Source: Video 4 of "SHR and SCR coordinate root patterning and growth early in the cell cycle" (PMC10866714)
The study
The authors switch on fluorescent SHR in living roots of the shr2 mutant, which has a single layer of ground tissue because it lacks the formative division that makes separate endodermis and cortex. They image the roots in 3D for many hours and measure SHR in single nuclei.

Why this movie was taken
It is part of the basic description of the inducible line, here along the full length of the imaged root. Dexamethasone (10 μM, full induction) activates GAL4-GR, expressed from the SHR promoter, which turns on UAS:SHR-GFP. Green is SHR-GFP; the line also carries a red nuclear marker (H2B-RFP), not shown here. Single panel: median longitudinal confocal slices of one growing root, registered (aligned) over time. Stacks were taken every 15 min; the printed clock runs from 00:17:12 to 24:32:11 (h:min:s). Scale bar length not given.

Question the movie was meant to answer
When and where does SHR-GFP signal appear along the root after induction, and how does its distribution change over time?

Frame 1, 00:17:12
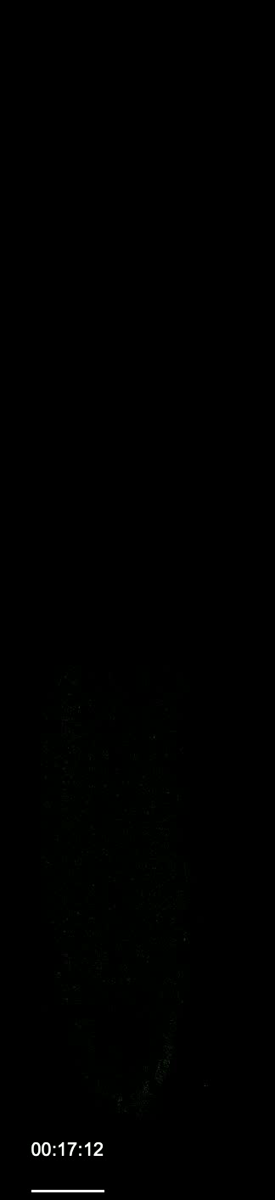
The root tip has not yet accumulated SHR: stele cells carry GAL4-GR, driven by the SHR promoter, but at 17 minutes on the clock, which probably counts from dexamethasone treatment, the tissue shows no recognisable SHR-GFP. In wild-type roots, SHR is made in the stele and moves through plasmodesmata into the adjacent layer, where it partners with SCARECROW. SCARECROW helps hold SHR in the nucleus, and together they activate targets including SCARECROW itself and CYCLIN D6, which promotes the formative division of the cortex/endodermis initial daughter. Without SHR, the shr2 ground tissue stays as one layer. Dexamethasone should release GAL4-GR to enter nuclei and transcribe UAS:SHR-GFP, so the movie tests when the protein appears, where along the root it builds up, and whether it spreads outward from the stele.

Only a very dim haze fills the meristem when the frame is brightened, with no stele column and no ring or file of nuclei; the specks in the close-up are at the level of noise and compression, so they cannot be counted as nuclei. The slightly brighter rim around the tip lies in the root cap, outside the SHR domain, and is probably autofluorescence. Transcription may already have begun, since translation and GFP maturation delay any visible signal.

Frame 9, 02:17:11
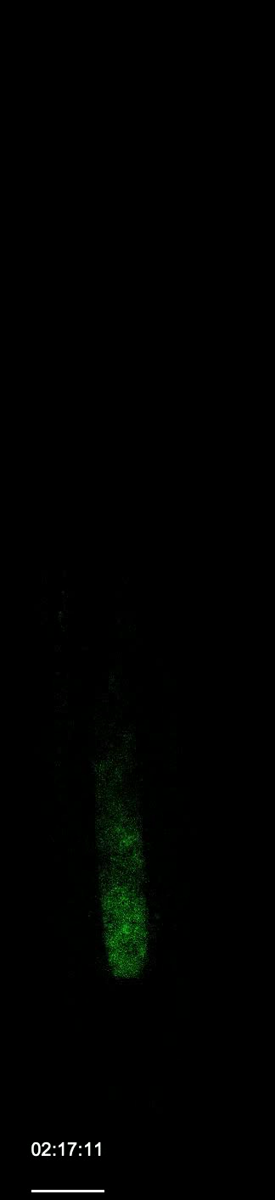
Stele cells have begun making SHR-GFP, so GAL4-GR is now driving UAS:SHR-GFP. At 01:17 there is at most a noise-level hint in the lower stele, but by 02:17 a clear column fills the centre of the meristem. Most of the visible rise therefore falls in the second hour, as expected if transcription, translation and GFP maturation must come first.

The youngest stele cells lead. SHR-GFP is strongest at the rootward end, stops sharply there, probably just above the quiescent centre, and fades shootward. Stronger promoter activity, denser cytoplasm with smaller vacuoles, or faster dexamethasone entry could each produce this gradient.

Within the column the protein is diffuse with a few brighter patches, consistent with the nuclear and cytoplasmic SHR known from wild-type stele. No file of bright nuclei flanks it, so movement into the ground tissue is not yet evident, although small amounts could escape detection.

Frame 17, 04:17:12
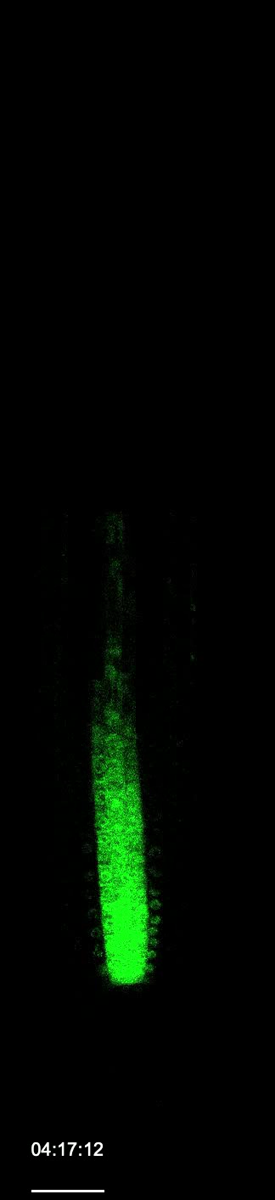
SHR has now reached the ground tissue. A first faint nucleus appears beside the lower stele at about 03:17, roughly an hour after the stele column became clear. By 04:17 a file of nuclei lines one flank and a weaker file the other, strongest near the rootward end and fading shootward. The delay, the low level and the matching gradient fit SHR-GFP moving out of the stele through plasmodesmata, although this movie alone cannot exclude weak local expression.

In these neighbours SHR-GFP sits in nuclei, many ring-like around a dark centre, probably the nucleolus, with little cytoplasmic signal. Residual SCARECROW in shr2 probably traps it there, and no signal is seen in layers farther out.

Stele cells keep accumulating SHR faster than they lose it. The rootward end now saturates the display, hiding its nuclear pattern and further gain. Shootward, ring-like nuclei become visible, and older stele shows a thin central strand, so induction reaches beyond the youngest cells.

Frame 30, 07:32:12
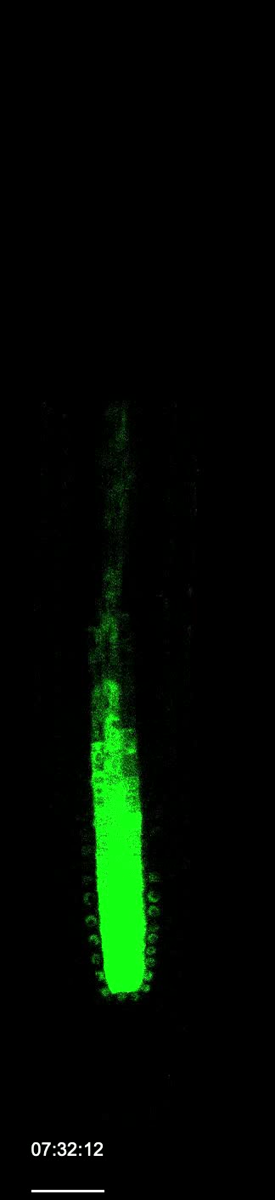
SHR has now reached the cells capping the stele as well as those beside it. A short row of weak nuclei emerges just below the stele's rootward end, hinted at by about 05:32 and recognisable by 06:17. They are probably quiescent-centre nuclei, where wild-type SHR also moves and is retained (PMC4946880); this supports the earlier reading that the stele signal ends just above them.

Ground tissue nuclei continue to load SHR, and the two flanks become more even. The protein remains nuclear and confined to one layer, consistent with SCARECROW-dependent retention. No formative division is evident yet: an H2B-RFP recording that matches this root (Supplementary Video 3) still shows one layer of ground tissue nuclei, with only a proliferative, transverse division at about 07:02 to 07:17, far above the niche where SHR is weak.

The stele saturates the display over much of the meristem. At its shootward margin, neighbouring cells differ sharply, a central file outshining its flanks, which suggests cell-specific promoter activity or different dilution as cells enlarge. The longer shootward strand reflects growth between the meristem and older stele rather than an advancing SHR front: the shootward edge of the imaged field recedes steadily from the tip as the root lengthens.

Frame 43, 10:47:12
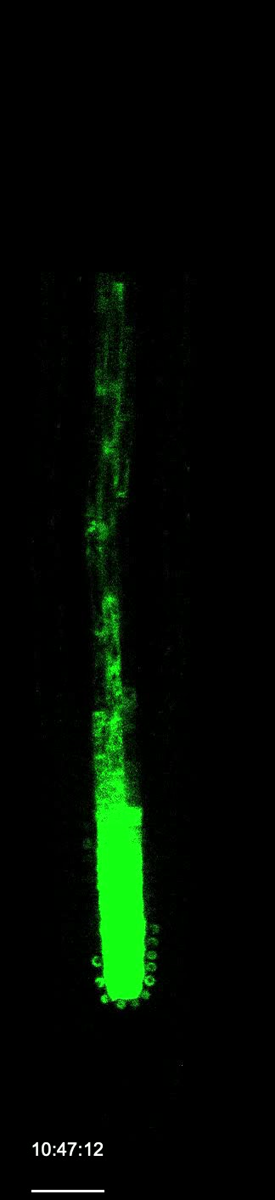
Ground tissue cells are losing nuclear SHR as they enter the formative division that SHR is meant to trigger. On one flank, shootward nuclei fade between about 08:32 and 09:17; on the other, two nuclei a few cells above the niche fade from about 10:02 to 10:47. Here only the loss is visible, but an H2B-RFP recording that matches this root (Supplementary Video 3) shows mitosis at these places: two cells on the first flank at about 09:17, with daughters side by side across the root axis soon after, and two on the second at 10:17 to 10:47. One cell just above those divides along the axis instead, at 09:47 to 10:02, a proliferative division. The uppermost nuclei on the first flank also drift out of focus.

Nuclear release at mitosis or protein turnover could clear SHR; supply is not failing, since the neighbouring stele stays saturated. Nuclei beside the niche have not yet divided and keep gaining SHR, as do the presumed quiescent-centre nuclei.

Older stele elongates while still making SHR: recognisable cell borders move apart, faster farther from the tip. Signal there rises despite expansion and increasingly traces cell edges, probably cytoplasm pressed thin by vacuoles. The bright zone's sharp shootward edge follows a cell end and moves slowly with its cells, so neighbouring stele cells differ in SHR level.

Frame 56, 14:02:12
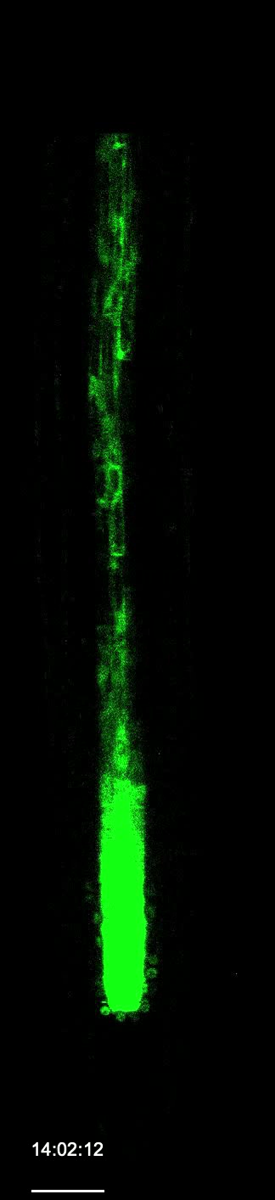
Ground tissue is now dividing formatively down to the niche, and SHR reloads into the inner daughters. From about 11:47, small nuclei pressed against the stele appear on one flank where larger SHR-loaded nuclei had faded. The H2B-RFP recording matching this root (Supplementary Video 3) shows them as inner daughters, each beside an outer sister with no detectable SHR; this explains why SHR-GFP alone never shows a pair. The difference could reflect entry from the stele next door, retention by SCARECROW, or both.

Nuclei nearest the niche hold SHR longest. One on the other flank loses it at 12:32, when H2B-RFP shows a mitotic plate, followed by side-by-side daughters at 12:47; two cells above divide between 13:17 and 13:47. On the first flank, a strongly loaded nucleus just above the niche drops to a quarter of its SHR by 13:32 and almost none by 13:47, while its H2B-RFP stays sharp. The dimming by 14:02 is therefore largely real loss before or during division. Presumed quiescent-centre nuclei persist.

Stele cells carry SHR as they leave the meristem and elongate. One recognisable cell end in the older stele recedes from the tip at constant distance from the field's shootward edge, so stele beyond it has stopped elongating. Younger elongating stele thins to a haze, probably as expansion outpaces synthesis, while fully elongated cells hold peripheral signal.

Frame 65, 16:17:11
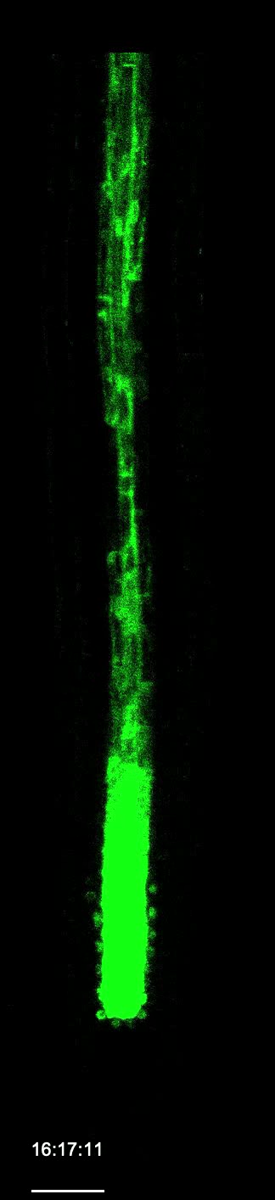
Ground tissue beside the niche finishes losing SHR and then regains it in nuclei that hug the stele. At 14:32 and 14:47 the lowest cells on both flanks are nearly empty of nuclear SHR, while nuclei pressed against the stele a few cells up are bright. From about 15:47 nuclei reappear lower down, but closer to the stele than those lost. They are probably inner daughters of formative divisions, as H2B-RFP showed in this root up to 13:47; their mitoses cannot be seen here. Two nuclei higher on one flank still stand away from the stele, at the height where a proliferative division occurred earlier, so some ground tissue may remain undivided. Presumed quiescent-centre nuclei keep their signal throughout.

Mature stele continues to hold SHR after elongation stops. Two recognisable cell ends keep fixed distances from the field's shootward edge while the tip grows away, placing most growth between them and the meristem. The narrow stretch where only a central file carries much SHR travels with its cells, suggesting a cohort with patchy expression, although tilt out of focus could contribute.

The stele brightens abruptly along its whole length between 14:32 and 14:47, the oldest part by nearly half. So uniform a jump is probably a change of plane or imaging, not a burst of synthesis. The saturated zone lengthens slightly, its edge keeping a sharp front as cells move shootward.

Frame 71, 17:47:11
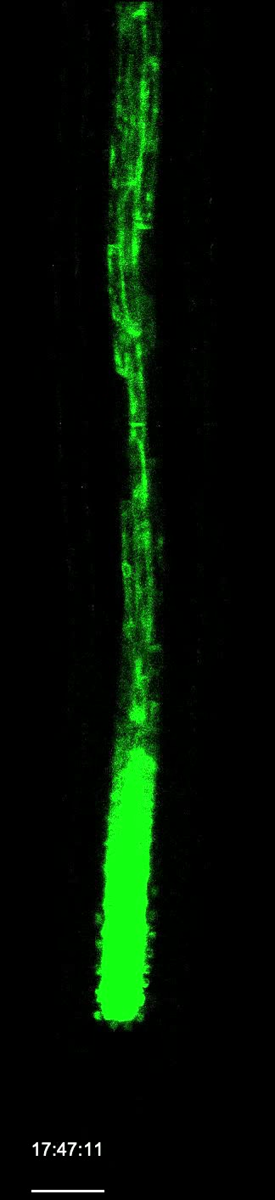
Stele cells in the patchy cohort have now finished elongating, so the growth zone lies closer to the meristem than the cells followed earlier. The flank cell end where the broad stele narrows, a cross wall within the narrow strand and the next flank cell end rootward all recede from the tip together, keeping their spacing. Growth therefore continues steadily below them, and SHR induction has not stopped elongation.

The low-SHR flanks of that strand begin and end at sharp cell ends that travel with the tissue, which favours cell-to-cell differences in promoter or GAL4-GR activity over tilt, though focus may add to it. Within these mature cells SHR-GFP remains at the periphery, and its bright patches shift between time points, probably as cytoplasm streams around the vacuole.

Ground tissue keeps nuclear SHR beside the niche in a single row on each flank, close against the stele, as expected if inner daughters hold SHR and outer ones do not. The two nuclei that stood away from the stele on one flank fade between 16:17 and 16:47. They may be entering their own division, but the upper nuclei on the other flank also weaken, so drift in focus could explain both. The presumed quiescent-centre nuclei persist.

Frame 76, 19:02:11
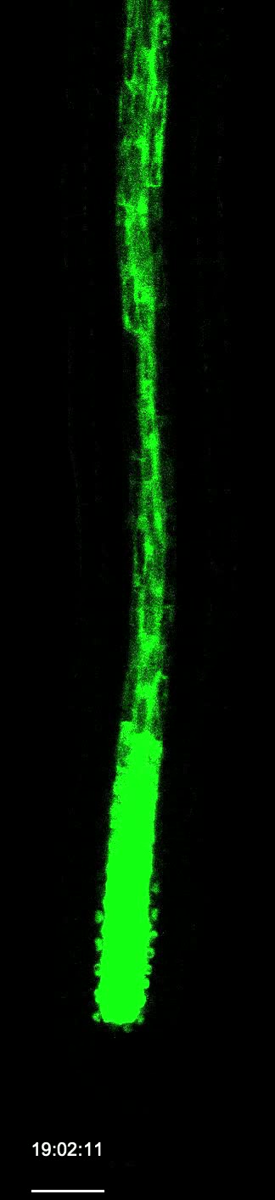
Mature stele cells are being left behind steadily as the root grows, while the youngest elongating cells still move only slowly away from the meristem. The two flank cell ends in older stele recede together at constant spacing, roughly twice as fast as the bright patch just shootward of the saturated zone. That difference places expansion between them and shows no obvious growth arrest under sustained induction.

In the mature stele, one bright SHR-GFP patch keeps nearly the same distance from the flank cell end. It is probably a nucleus or cytoplasm at a cross wall, so not every patch is streaming.

Stele cells at the top of the saturated zone now end in a step: by 19:02 one flank reaches farther shootward. The step has a cell-shaped outline and has crept shootward, which suggests strongly expressing cells leaving the meristem.

Ground tissue nuclei against the stele, several cells above the niche, are clearer on both flanks at 19:02. Stele all along the root brightens at the same time point, so this is probably a return to focus, as the dimming by 17:47 may have been a loss of it, rather than new SHR entry. Presumed quiescent-centre nuclei persist.

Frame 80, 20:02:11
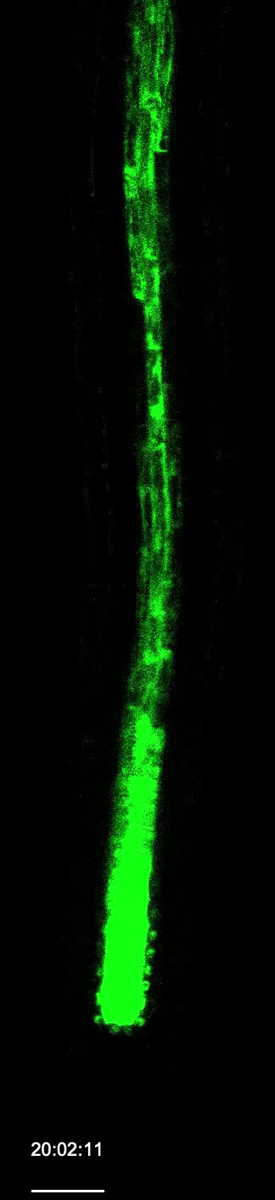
Stele cells that have finished elongating keep their SHR-GFP mobile within the cytoplasm. Around one flank cell end the signal is a thin line at 19:02, thickens into a patch filling the end by 19:32, and is a thin line again at 20:02. Such quick reversal fits cytoplasm streaming around the vacuole rather than new synthesis, although the imaged plane also shifts at 20:02. These cells are still being left behind at a steady pace: this end and the next flank end rootward recede together with broadly unchanged spacing, so growth below them continues under sustained induction.

The stele dims along its whole imaged length between 19:47 and 20:02, the oldest part by about an eighth and elongating cells by about a fifth. One flank of the shootward meristem drops out of saturation, and ground tissue nuclei on that side vanish together except closest to the niche, while several remain on the other. A loss that reaches fully grown stele as well as ground tissue in one interval is probably a shift of the imaged plane, tilted toward one side, not SHR turnover. Presumed quiescent-centre nuclei persist.

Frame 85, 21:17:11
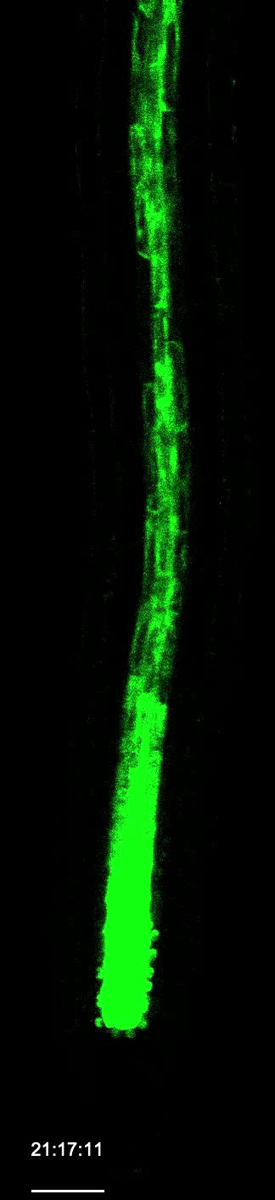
Ground tissue beside the niche has kept its nuclear SHR: by 20:17 nuclei are back along the flank that lost them at 20:02, and the stele along the whole root returns to its former brightness. Recovery of old and young tissue together within 15 minutes points to a momentary shift of the imaged plane, not SHR turnover. The upper nuclei thin out again from 21:02, more on the same flank, so focus may still be drifting. Nuclei that remain lie close against the stele, where inner daughters are expected. Presumed quiescent-centre nuclei persist.

Strongly expressing stele cells are moving out of the meristem. The stepped, cell-shaped shootward edge of the bright zone advances from about 20:32, more slowly than the mature flank cell ends, as expected for cells just entering elongation. The two mature ends recede together at broadly unchanged spacing, so growth continues below them.

At the lower of those ends, SHR-GFP again fills the cell end at 20:32, outlines a rounded space at 20:47 and returns to a thin line by 21:17, consistent with cytoplasm shifting around the vacuole.

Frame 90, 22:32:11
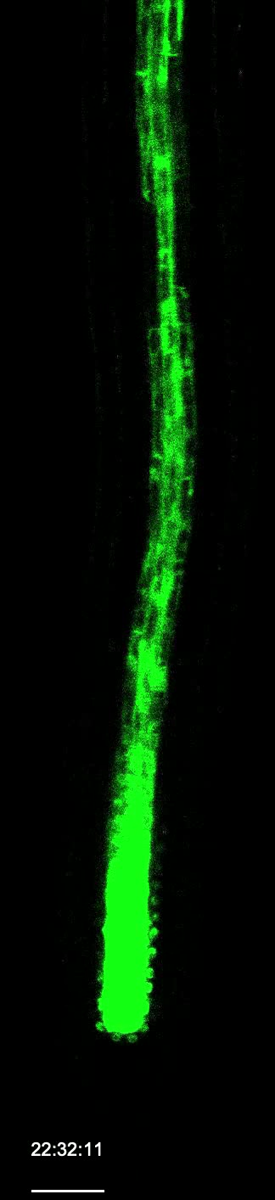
Strongly expressing stele cells have now separated from the saturated meristem as they enter elongation. Their bright block moves shootward, but more slowly than the mature cell ends. From 21:47 the stele rootward of it dims to visible cell outlines, leaving a gap by 22:02. Overall brightness hardly changes over this interval, so the gap belongs to these cells rather than to an imaging step. Expansion and vacuole growth probably dilute SHR-GFP in the gap, although focal drift or weaker expression there could contribute.

Mature stele is still carried away at a steady pace, its flank ends keeping their spacing. A central bright patch travels with the upper end at nearly fixed distance, supporting an anchored nucleus or cytoplasm at a cross wall rather than streaming.

Ground tissue nuclei reappear higher up one flank by 22:17, while the other shows them mainly near the niche; this asymmetry probably reflects focus rather than loss. Presumed quiescent-centre nuclei are now distinctly ring-like. SHR-GFP still marks one row of nuclei on each flank, so it cannot show the outer daughters.

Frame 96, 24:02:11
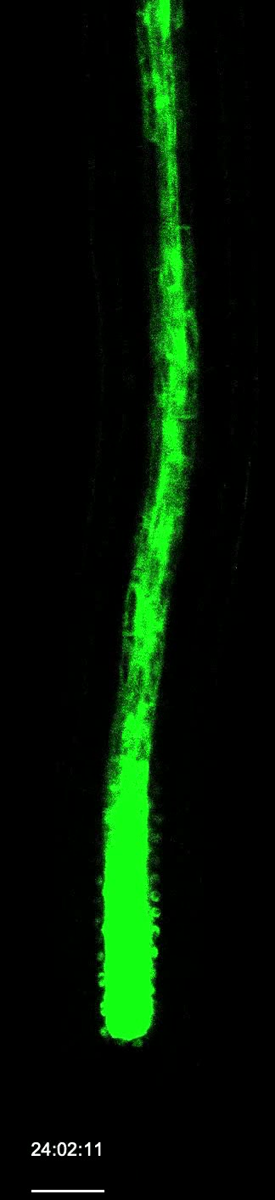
The strongly expressing stele cells are now elongating in earnest. Over this interval their block travels shootward almost as far as the mature flank ends, which keep their spacing, so it has probably sped up while crossing the elongation zone. It also stretches, its shootward edge outrunning its rootward one. By 23:47 one flank cell in it outlines a long SHR-poor space, probably its vacuole, pressing SHR-GFP to the periphery.

Behind this block, the shootward meristem stele saturates again from about 23:17 and looks brighter still at 24:02. Older stele brightens a little at the same two time points, so part of this is probably focus or imaging rather than a new strongly expressing group.

Ground tissue nuclei retain SHR on both flanks, and by 24:02 weak ones are visible well up one flank, just outside the stele. On the other side, a lone bright nucleus far above the niche persists from 22:17 onward within a dim outer stele file whose cytoplasm surrounds it. It is probably a stele nucleus, perhaps in the pericycle, rather than ground tissue. Presumed quiescent-centre nuclei persist.

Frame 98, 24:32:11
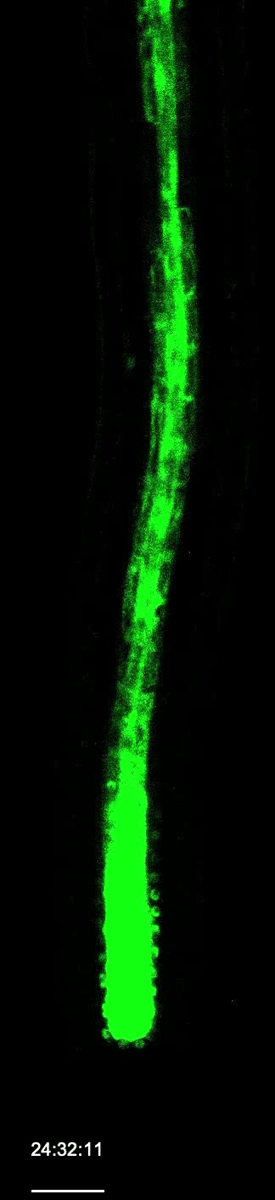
Stele cells keep moving SHR-GFP out of the meristem as the recording ends, and root growth shows no sign of stopping after a day of induction. The two mature flank ends again recede together at unchanged spacing, and the bright cohort follows at a broadly similar pace. Its SHR-poor flank space is no longer resolved by 24:17, probably a focal change. The meristem stele behind it breaks into patchy signal rather than forming a second discrete block.

The bright nucleus beside the upper meristem becomes ring-like at 24:32. It still lies inside a dim outer stele file, so it reports uneven SHR among stele cells rather than SHR held in ground tissue. A faint spot outside the older stele, hinted at by 24:17 and clearer by 24:32, could be a ground tissue nucleus, but its identity is uncertain.

Ground tissue still concentrates SHR in one row of nuclei on each flank, brightest near the niche and weak higher up one flank; presumed quiescent-centre nuclei persist. Without H2B-RFP the outer layer is invisible here, so these late frames cannot show whether each cell has divided.

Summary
Dexamethasone releases GAL4-GR to enter nuclei and transcribe UAS:SHR-GFP in stele cells, where the SHR promoter is active. The root shows no recognisable SHR-GFP at 00:17, at most a hint at 01:17 and a clear stele column by 02:17, strongest rootward. A first faint nucleus appears in the adjacent ground tissue at about 03:17, with files on both flanks by 04:17. Cells capping the stele, probably the quiescent centre, show nuclear signal by about 06:17. This order fits SHR moving through plasmodesmata and being retained in nuclei with SCARECROW, as known from wild type (PMC4946880). From about 08:32 to 14:32 ground tissue nuclei lose SHR, shootward first and beside the niche last. An H2B-RFP recording that matches this root (Supplementary Video 3, to 13:47) shows many of these losses accompanying formative divisions, after which SHR returns in inner daughters pressed against the stele and not detectably in outer ones. Stele cells meanwhile elongate and carry SHR-GFP shootward, keeping it mostly peripheral once mature. Growth continues to 24:32.

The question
The movie answers this clearly for the stele and partly for the ground tissue. SHR-GFP appears first in rootward meristem stele (absent 00:17, clear 02:17), then in one flanking layer (about 03:17 to 04:17) and the presumed quiescent centre (about 05:32 to 06:17). Flank nuclei load, clear from 08:32 onward as cells divide, and reload closer to the stele by about 16:00. By 17:47 stele carries SHR to the top of the view, combining transport by growth with expression in older cells. At 24:32 meristem stele remains brightest and flanking nuclei are strongest near the niche. Display saturation from about 04:17 hides stele kinetics. Abrupt brightness changes along the root at 14:47, 19:02 and 20:02 are probably focus or imaging. SHR-GFP alone cannot show the divisions, because only inner daughters carry visible SHR, and movement is inferred from order and delay.

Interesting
First, ground tissue nuclei lose SHR around formative division, and only inner daughters visibly regain it. SHR might be degraded or released at mitosis; inner daughters might then receive and retain all incoming SHR, with SCARECROW restricting movement outward. I am fairly sure of the pattern where H2B-RFP shows it, less so of the cause or of later cells. Photoconvert SHR before division, measure degradation, and compare both daughters without SCARECROW.

Second, stele contains neighbouring cells with sharply different SHR-GFP, in the meristem and, most clearly at 17:47, in mature tissue; the borders travel with the cells. Cell types or lineages may differ in promoter or GAL4-GR activity. I am fairly sure of the pattern, though tilt may exaggerate it. Cross-sections with cell-type markers and a UAS-driven immobile reporter would test this.

Third, a strongly expressing cohort leaves the meristem by 22:32 without a clear successor by 24:32. This could mean pulsed expression, or dilution during rapid elongation. I am unsure. Track single cells in unsaturated stacks, correcting for volume and depth.

